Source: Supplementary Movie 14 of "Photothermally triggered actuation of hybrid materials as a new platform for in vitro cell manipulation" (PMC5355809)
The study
The authors build a culture surface of small polymer plates standing in a temperature-responsive hydrogel loaded with gold nanorods, which absorb near-infrared light. It is designed to let a focused 808 nm laser apply local mechanical stress to cells attached to the plate tips.

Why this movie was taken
It is one of several cell manipulation experiments, here with repeated pulses. The cells are live mouse mesenchymal stem cells (D1 ORL UVA) labelled with CellTracker Green CMFDA, shown in grey by epifluorescence. According to the caption, reflected brightfield is also used, to show the plates. The gel has 30% v/v nanorod stock. The laser (about 4 mW) was pulsed 3 s on, 3 s off, for 6 min in all; segments from the beginning and end are joined. Fluorescence was recorded at 5 frames per s; playback is 4x speed. No clock is printed. Scale bar 10 µm. The first and last frames show different cell arrangements; the reason is not stated.

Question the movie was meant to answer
What happens, if anything, to the shape of cells on this surface during repeated laser pulses, and between them?

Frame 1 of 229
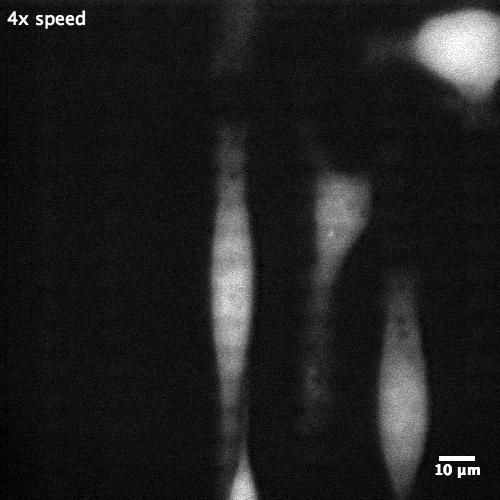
These mesenchymal stem cells are adherent and contractile: they grip the plate tips through integrin adhesions, and their actomyosin pulls against those anchors, so cell shape reflects a balance between internal tension and where the adhesions sit. Live cells trap CellTracker Green in their cytoplasm after esterases cleave it, so the signal outlines the cell body and is brighter where the cell is thicker, but it shows neither actin nor adhesions. Under the laser, nanorods should heat the gel locally, making it expel water and shrink, which tilts or shifts the plates; on cooling it should reswell. Pulsing therefore asks whether attached cells are deformed, whether they recover elastically between pulses, and whether they remodel or detach over minutes.

At the start, the cells are spread and polarised. Three lie nearly parallel, about 60–90 µm long and 11–15 µm wide, with thick centres thinning toward the ends; this shared axis probably comes from guidance by the plates, which show only as a very faint regular lattice on the cell-free surface. The middle cell is asymmetric, with a broad, blunt body and a long thin tail, suggesting uneven anchorage. A much brighter, more compact cell nearby is probably thicker and less spread, though dye loading could contribute. No patch of laser light is evident yet.

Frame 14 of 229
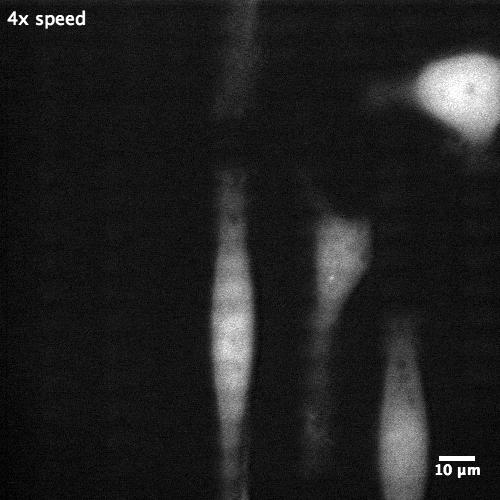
The cells hold their shape and their attachments here; nothing in this interval shows the gel deforming them. They stay still at first, then all are carried together by about 12 µm along the long axis of the spindle-shaped cells. The spacing between neighbours, the spindle widths and the middle cell's blunt body and thin tail are all preserved, so the cells have been moved without visible strain. Crawling cells would not move in step, and at typical mesenchymal stem cell speeds this distance would take many minutes, not seconds. Heating of the gel around a focused laser spot should instead give displacements that differ between near and distant cells. The likeliest cause is therefore a move of the stage, perhaps to place a chosen cell under the laser, though a uniform drift of the whole sample is possible.

The unchanged shapes give a baseline for judging later pulses, although the lower ends of some cells have now left the field.

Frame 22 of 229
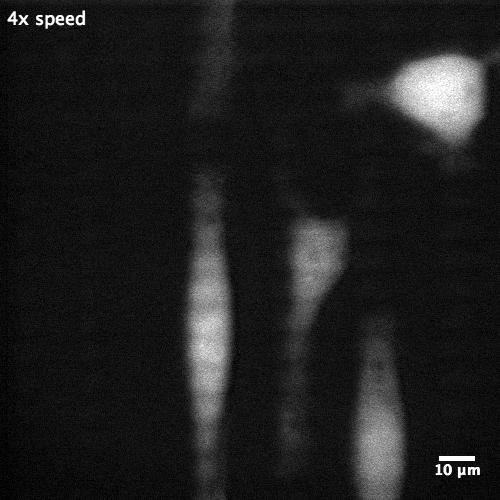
The cells are again carried as a group rather than deformed. They sit still for most of the interval, then all shift about 6–7 µm sideways, this time across the long axis of the spindles, within a few frames. The bright cell and the three spindles move by nearly the same amount and keep their spacing, so neither crawling nor local shrinkage around a laser spot fits well. Another stage move remains likeliest, though uniform sliding of the sample is not excluded.

Just before the shift the cells also blur slightly: the bright granule in the middle cell fades and the spindles look a little wider, which is probably loss of focus rather than spreading. The gel surface sinking or rising could do this, but so could refocusing.

The bright cell, now fully in view, has thin processes leaving its corners, suggesting it is anchored at several points. None visibly retracts, so attachments appear intact.

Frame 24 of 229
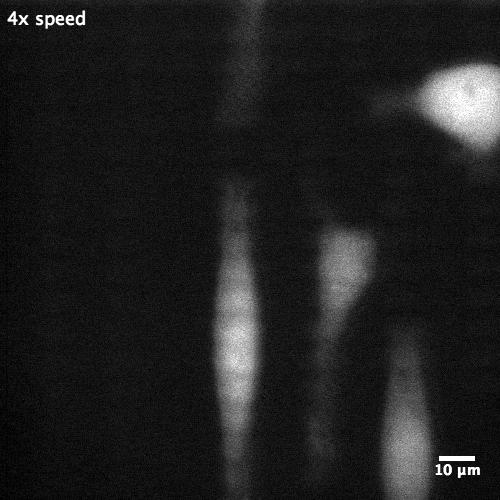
The cells keep their shape while being carried together again, so there is still no sign that a pulse has strained them. All four main cells move about 7–8 µm, mostly across the spindles' long axis, with most of that between the last two frames. Their spacing, the middle cell's blunt body and the left spindle's width are preserved within the blur. Motion this abrupt and uniform is far too fast for crawling and does not look like gel shrinking toward a laser spot; continued repositioning of the stage remains likeliest.

Detail in the spindles and the middle cell's tail sharpens briefly, then fades, which supports a focus change over real thinning or spreading. A dark round spot seems to lie inside the bright cell, but it stays at one place in the field while the cell passes beneath it, so it is a mark in the optical path and not a vacuole. The cell's process toward the spindles persists; the opposite one has left the field, so its attachment can no longer be judged.

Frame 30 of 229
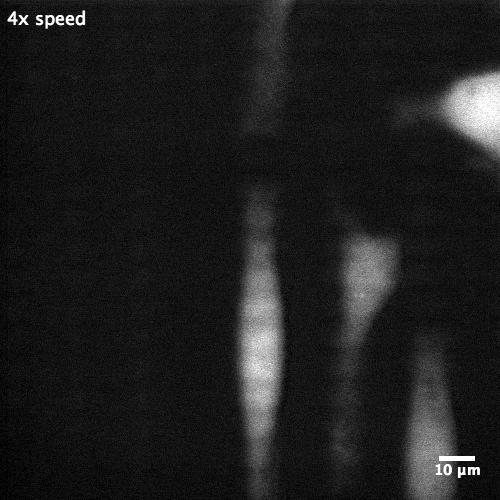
The cells come through this interval without visible strain, still carried as a group rather than pulled out of shape. All four shift about 6–7 µm across the spindles' long axis and 2–3 µm along it. Most of this happens at the start, followed by a near-stop and another small step at the end. Their matching displacement still favours stage movement over local gel shrinkage.

Focus comes and goes: the middle cell's granule and the outlines of the spindles fade, return for several frames, then soften again. The spindles look wider when blurred but regain their previous width, so this is not cell spreading and recoil. Vertical gel motion could contribute, but if every recorded frame is kept, the fastest reversals are much shorter than a 3 s pulse, making refocusing more likely.

In the sharper frames, the middle cell shows a thin process from a corner of its blunt end, so it is probably anchored there as well as by its tail. Small dark spots in the right spindle may be dye-excluding vesicles.

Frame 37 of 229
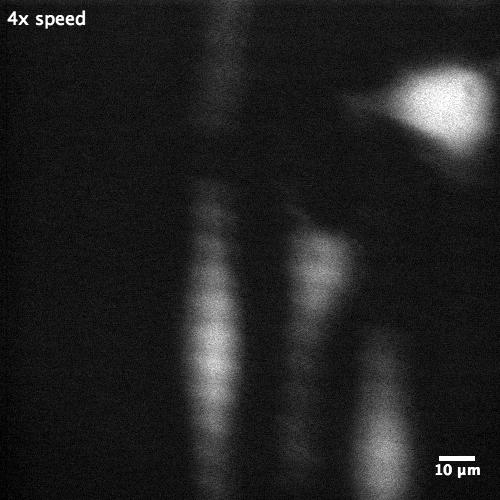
The cells again keep their shape: they hold nearly still for most of the interval, then shift together about 13 µm across the spindles' long axis, almost all in the last step, reversing the previous direction. All four cells keep their relative positions, which favours the stage being moved back over gel contraction around a laser spot. They look wider at the end only because they are defocused.

While they are still and sharper, the left spindle shows regular cross-bands about 8 µm apart, with matching bands along the middle cell's tail. Shared spacing across two cells is unlikely to come from organelles. It probably marks the rows of plates beneath, with the cells draped across several tips or the plates altering the light.

The middle cell also shows a faint process at its second blunt corner, suggesting another anchor. The bright cell's whole body is back in view, still compact, and its inward process persists.

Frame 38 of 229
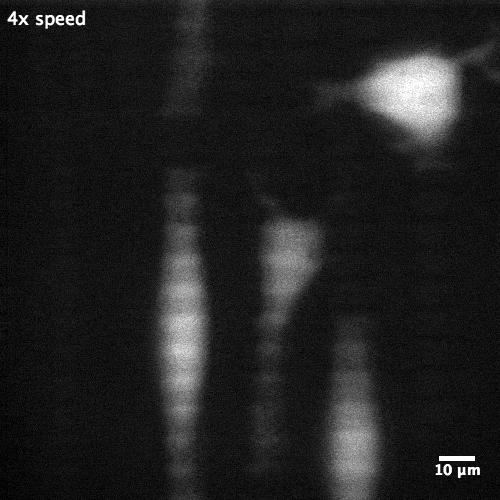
The cells are still being carried as a unit without strain: all four move about 8–9 µm further across the spindles' long axis and about 3 µm along it within one frame. Their spacing is unchanged, so this continues the stage move noted last time. Focus returns in the same step, and the spindles regain their narrower outlines, confirming that their apparent widening was blur.

The right spindle now shows the cross-bands too, at about 8 µm spacing and roughly in register with those in the left spindle and the middle cell's tail. Three cells sharing one pattern strengthens the reading that plate rows shape or shadow them. The middle cell's flat blunt end runs parallel to the bands, so it probably stops along a row.

The bright cell's outer process is back in view and still extended, and a short process at its lower corner ends in a faint foot, probably another anchor. No attachment has visibly failed.

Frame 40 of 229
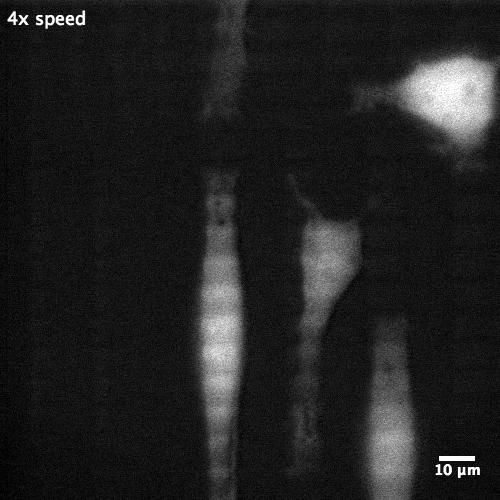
The cells still ride along as a set without visible strain. All four move about 9–10 µm across the spindles' long axis, mostly in the first step, and slow together with their spacing kept. They are now carried back the way they came in the last step, so this is continued stage repositioning. The apparent slimming of the left spindle, from about 13 to 12 µm, accompanies sharper focus and is not contraction.

That sharper view reveals more of the cells' anchorage and contents. The far part of the middle cell's tail resolves into two thin strands with a darker gap between them, so it probably thins or splits there, perhaps where it spans plate tips. A similar faint strand runs beside the left spindle's lower end. The middle cell's corner process is slim and bent, still attached to its body. Small dark spots in the left spindle's upper end travel with the cell and are probably dye-excluding vesicles. The bright cell's outer process has left the field, so that anchor cannot be judged.

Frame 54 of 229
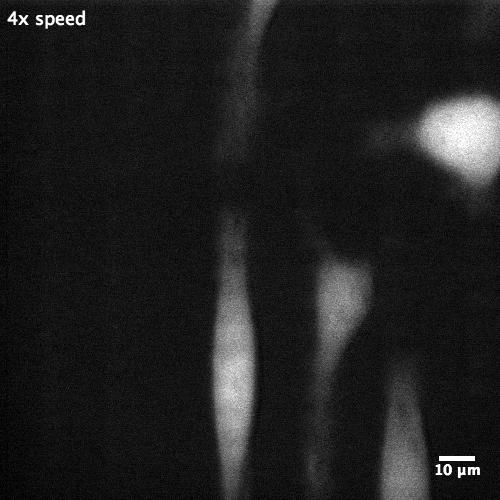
The cells keep their shape and grip through this interval, with no sign of a pulse pulling on them. They are jogged back and forth by 2–4 µm across the spindles' long axis for a few frames, hold still, then move about 12 µm along it over the last two frames. The left spindle stays about 12 µm wide and its gap from the cell end above is unchanged, so a stage move again fits best.

During the still stretch, the cross-bands and the corner process fade while the middle cell's granule and the right spindle's dark, vesicle-like spots sharpen. The focal plane has therefore probably risen from the plate tips into the cell bodies. This supports the bands belonging to the undersides of the cells, at or near the plates, and the thin processes lying low as anchors.

By the end everything blurs, so the bright cell's smoother outline should not be read as rounding up; its inward process is still faintly visible. The upper cell's end now connects to a brighter, bent portion entering the field.

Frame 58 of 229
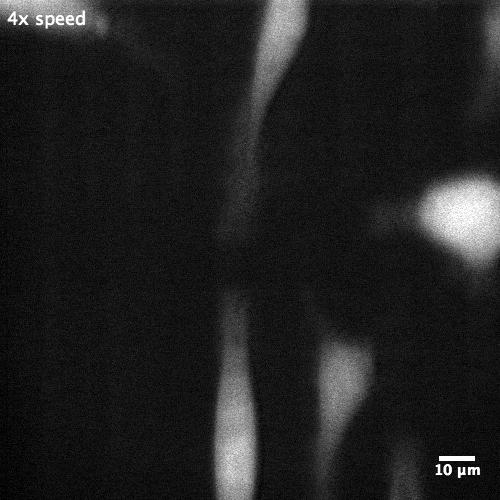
The cells keep their shape and hold while carried together by about 22 µm along the spindles' long axis: a first step of 6–7 µm, a near-pause, a small step, then about 13 µm in the last. The left spindle's 14 µm gap from the cell above it does not change, so the stage is probably still being moved to survey the culture, with no sign of a pulse.

During the near-pause the middle cell's granule, the dark spots and the left spindle's bands sharpen together, then blur. This weakens my last note's claim that the bands lie clearly below the granule.

The upper cell now shows a broad body, about 11 µm wide, tapering to a faint tail, so uneven anchorage like the middle cell's may be common here. A bright cell newly in view lies across the spindles' axis and sends out a faint, thin process. Any guidance by the plates is therefore not binding on every cell.

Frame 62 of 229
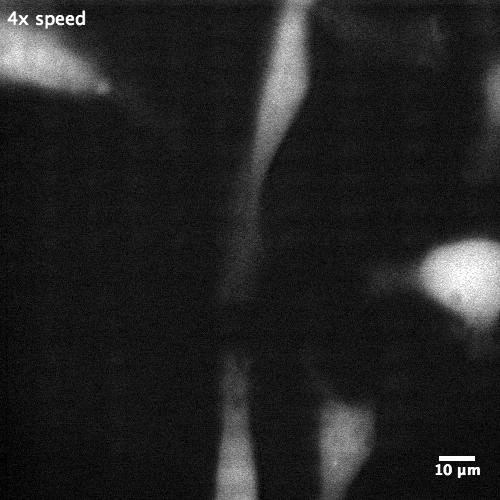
The cells keep their shape and anchorage while being carried together another 17 µm or so along the spindles' long axis: a step of 5–6 µm, a halt, about 3 µm, then about 8 µm. The 14–15 µm gap between the left spindle and the cell above it is unchanged, so this is probably still stage travel, with no sign of a pulse straining anyone.

When focus is good, during the halt and again at the end, faint stripes run across the cell-free surface as well as through the left spindle. They belong to the plate lattice, and support the bands coming from plate rows rather than from the cells' contents.

The upper cell narrows again above an angular shoulder, so its shape is more spindle-like than my last note implied. Beside its upper end lies a very dim, broad patch, probably a thin sheet of cytoplasm from this cell or a flattened neighbour. The crosswise cell's process leaves from a small bright knob, and the bright cell's inward process and lower foot persist.

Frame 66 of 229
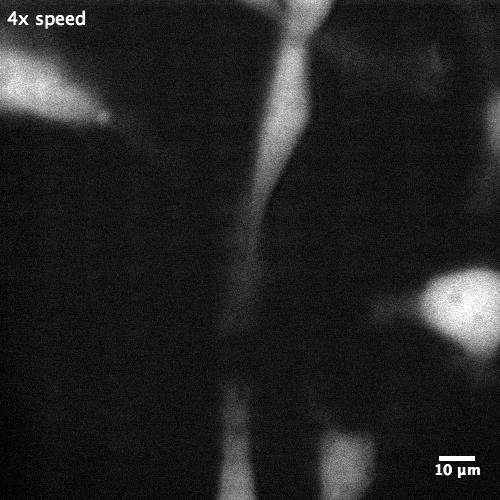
The cells still hold their shape and grip while being carried together another 8 µm along the spindles' long axis, in steps of about 1–2.5 µm. Spacing is unchanged and the bright cell keeps its inward process and lower foot, so stage travel still explains the motion, with no visible pulse response.

Dark spots again appear inside the bright cell, but they stay fixed in the field while the cell slides past them, so they too are marks in the optical path rather than vacuoles.

The upper cell's narrow neck meets a broad, bright body with an arm leading away, either a neighbour touching it or more of the same cell. The dim patch travels with them and reaches toward this junction, which supports a thin cytoplasmic sheet about 35 µm long, though its owner is unclear.

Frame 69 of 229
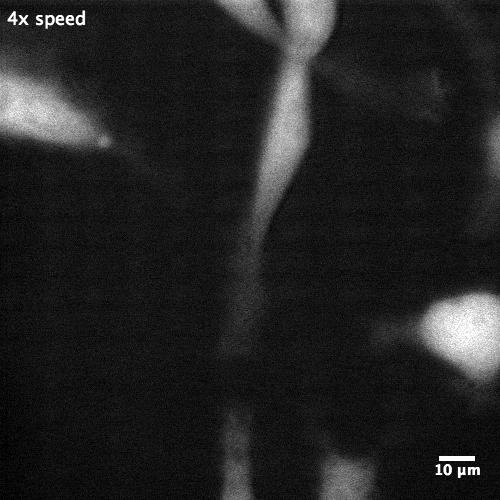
The cells keep their shape and grip while being carried another 7 µm or so along the spindles' long axis, in fairly even steps of 2–2.5 µm. The 14–15 µm gap between the upper cell's tail and the left spindle is unchanged, as is the bright cell's inward process, so stage travel still explains the motion and no pulse response is visible.

The bright cell's new shallow dent is probably not a membrane change: a fixed dark mark now lies over its edge.

More of the junction above the upper cell's neck enters the field, where a broad body and a tapering arm converge in a V. This could be one branched cell or two or more cells in contact; cytoplasmic dye alone cannot show the boundary. The dim patch runs from this junction to a slightly brighter, ragged far edge, as expected of a flat lamella with a thickened or ruffled margin, though no ruffling motion is seen.

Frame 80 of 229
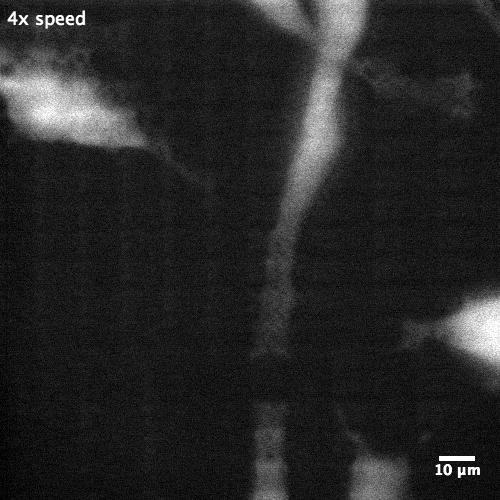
The record of these cells breaks off here: ten blank frames separate the last view from this one. The break probably marks the join between the early and late segments, so minutes, perhaps of pulsing, may be missing. The cells come out of it with the same outlines and neighbours, moved together about 8–9 µm across the spindles' long axis, and a gap of about 13 µm below the upper cell's tail. Whatever happened between, none of them has visibly detached or rounded up.

Thin structures are now sharp while the thick shoulder of the upper cell is blurred, so the focal plane has probably dropped toward the plate tips. This restores support for the frame 54 reading that the processes and bands lie low. The plate lattice shows faintly, and its columns change spacing along a seam just at the upper cell's tail. The tail ends there in a squared edge with two small corner points, facing the left spindle's equally square, banded end, so both cells probably stop along plate rows. The bright cell's inward process resolves into a forked foot, and the crosswise cell's thin process runs about 20 µm, probably to another anchor.

The crosswise cell also has a dim, mottled fringe, probably a thin lamella; its dark gaps could be vesicles or places where it spans plates. These structures were revealed by focus and need not be new protrusions.

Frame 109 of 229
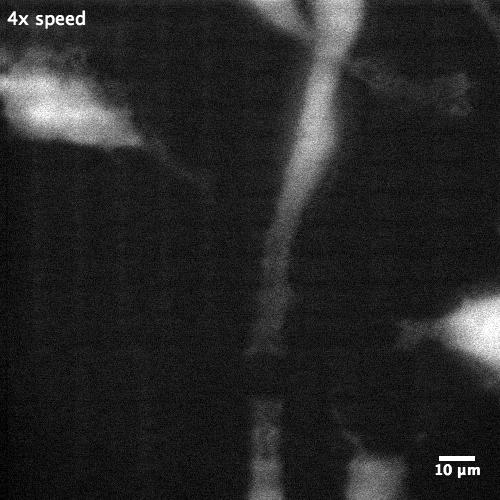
The left spindle's end is now stretched by what is probably the first visible laser pulse. A faint, banded glow switches on beside the upper cell's tail for 8–9 frames, nominally under 2 s, then off; in a companion movie of the bare surface, the laser spot looks like this and the plates around it lean inward. As it comes on, the spindle's squared end is pulled about 2.4 µm toward the tail within roughly a second, while the spindle some 15 µm further back barely moves. Its tip region is therefore stretched by about 15%, as expected if it grips plates drawn toward shrinking gel. The tail responds too: its lower part moves about 0.7 µm toward the spot and its end is drawn up by a similar amount, so this stretch shortens.

When the glow stops, the spindle's end relaxes back over several frames, roughly half of it in about a second, instead of snapping. By the end it is still about 0.8 µm short of its starting place, and the tail's end stays offset by about half a micrometre. Part of the strain therefore outlasts this pulse, through slow gel reswelling or small rearrangement in the cell. The middle cell's blunt end and the bright cell's forked foot move no more than the early shared drift of about 0.6 µm, so the pull is local and no visible anchor has released.

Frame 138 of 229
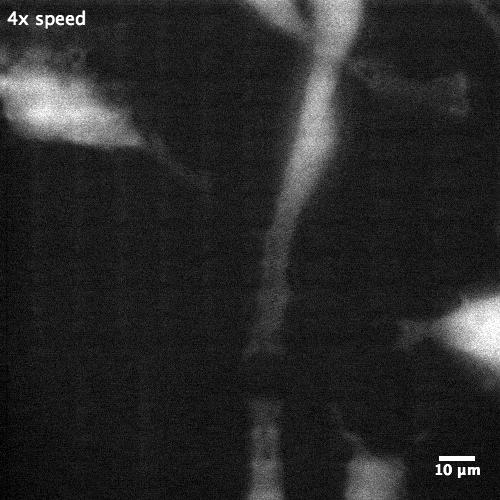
The left spindle's end is stretched and released a second time. The glow returns at the same place about 3 s after it last stopped, again for 8–9 frames, and the spindle's end again moves about 2 µm toward the upper cell's tail, then relaxes over the following seconds to where it stood before this pulse. The same cell end following the same course at the same place makes a mechanical pull by the heated gel much likelier than stray light, which would vanish with the glow. The glow is shorter than the stated 3 s pulse, so frames may be missing or the timing was irregular.

The tail's lower part again moves toward the spot, by about 0.9 µm, and its end is drawn up by about 0.6 µm, then both return. The tail's slight bulge looks the same before and after, so it is a stable feature.

Full return to the pre-pulse position suggests largely elastic behaviour of the cell end and its plates together; cytoplasmic dye cannot separate the two. The bright cell's forked foot and the middle cell's corner process barely move, so no visible anchor has failed.

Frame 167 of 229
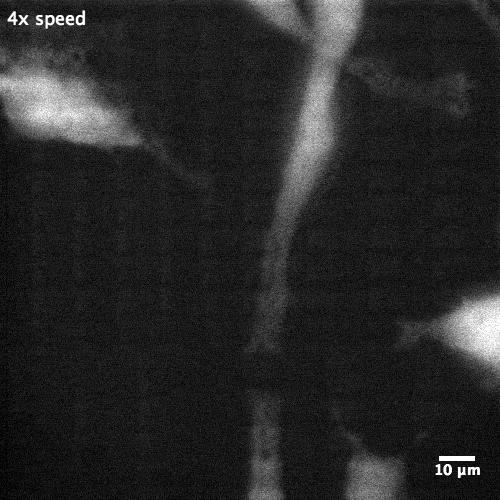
The left spindle's end is caught in the middle of a third pull. It creeps back slightly at first, finishing its recovery from the last pulse, until the glow returns beside the tail after about 7 s without one. Within about a second the end is drawn a little over 2 µm toward the tail, narrowing the gap from about 13.5 to 11 µm. The glow has been off for only two frames when the interval closes, so the end has hardly begun to relax and its displacement should not be read as a lasting change.

This is too fast for actin-driven protrusion, which takes minutes to cover micrometres in such cells, and it repeats the earlier pulls in size and direction. The cell end is therefore probably carried passively by plates drawn toward the heated gel.

The tail's lower part again moves toward the spot by about 0.9 µm while its squared end is pulled up slightly. The middle cell and the bright cell's forked foot, both further from the spot or off its axis, do not measurably move. No visible anchor has been lost.

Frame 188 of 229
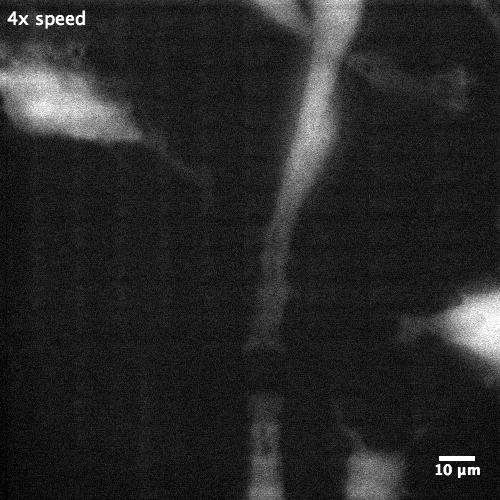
The left spindle's end springs back. With no glow in this interval, it retreats from the tail by about 1.5 µm, quickly at first and then more slowly, over nominally 3–4 s, and the gap reopens to about 13 µm. This exponential-like return after the third pull resembles the two before it. In a companion movie, bare plates of the same kind relax with a similar fast start and slow tail, so gel reswelling probably sets much of the pace, with the cell following its anchors. Creep within the cell could add to the slow part.

Near the end, all the cells shift together by about 1.5 µm along the spindles' long axis. The crosswise cell, the bright cell, the dim sheet and the middle cell move the same way and keep their outlines, so this is a small drift or stage movement rather than contraction or crawling.

The bright cell's forked foot, the crosswise cell's thin process and the middle cell's corner process persist, so visible anchorage is intact.

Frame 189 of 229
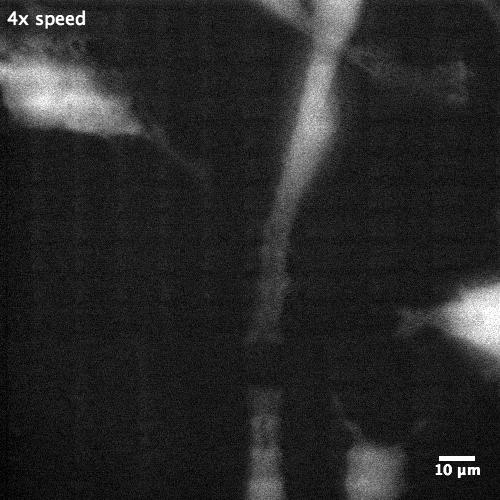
The cells are carried together again, by roughly 1.5–2 µm in one frame along the spindles' long axis, continuing the shift that ended the last interval. The crosswise cell, both spindle ends, the middle cell and the bright cell all move the same way. The gap between the upper cell's tail and the left spindle stays at about 13 µm and no glow accompanies the step, so stage movement or drift fits and a pulse does not: the pulses moved the spindle's end alone and left distant cells in place.

Focus sharpens in the same step. The left spindle's bands, the middle cell's squared blunt end and the bright cell's forked foot become clearer, as does a second bright area in the crosswise cell, which need not mean it has thickened. The crosswise cell's thin process remains extended, and no visible anchor has released.

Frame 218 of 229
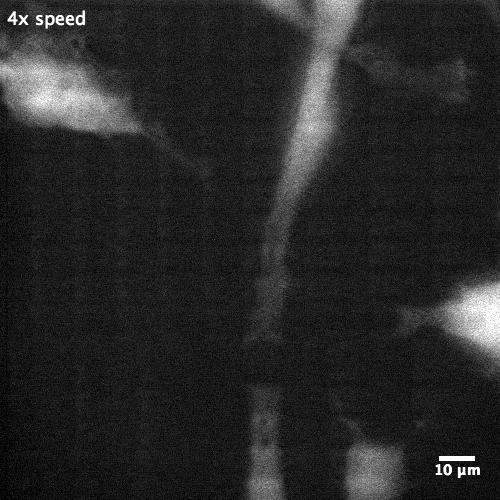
The left spindle's end is stretched a fourth time and again recovers. The glow returns for 6–7 frames on the cell-free surface between the upper cell's tail, the left spindle and the bright cell's foot. During it, the spindle's end is drawn about 2.8 µm toward the tail, the largest pull so far, and the gap closes from about 13.5 to roughly 11 µm. Once the glow stops, the end relaxes, fast then slowly, and by the close of the interval has recovered about four-fifths of the distance.

The spindle some 15 µm further back, the middle cell and the bright cell's foot hardly move, so the strain stays in the cell end nearest the spot. The tail's lower part is again pulled toward the spot by about 0.9 µm; its dim end is too indistinct under the glow to follow.

The slightly larger pull may mean the spot now lies better placed, because the sample was shifted a few micrometres beforehand; softening of the cell end by earlier stretches is possible but untested. The forked foot, the middle cell's corner process and the crosswise cell's thin process stay extended, so no visible anchor has failed.

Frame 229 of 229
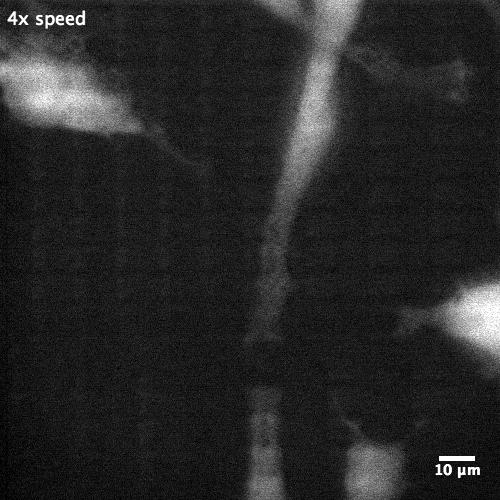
The left spindle's end completes its recovery and the movie ends with the cells at rest. It creeps back by only about 0.3 µm more, the slow tail of the last relaxation, and finishes within about 0.3 µm of where it stood before that pulse. Its gap from the upper cell's tail is again about 13 µm. The crosswise cell's thin process looks slightly more bowed in some frames, but both its ends stay put and the change is no larger than flicker in so faint a strand. The tail's squared end, the bright cell's forked foot and the middle cell's corner process all hold. No glow appears.

Across four pulses, the cell end nearest the spot has been stretched and released each time with little left over: it rests roughly half a micrometre nearer the tail than before the first. Its adhesions evidently kept their grip, because a detached end would not follow the same course repeatedly. Such strain can be taken up passively by the cell's cortex and cytoskeleton. Cytoplasmic dye cannot show whether adhesions or actin tension changed in response.

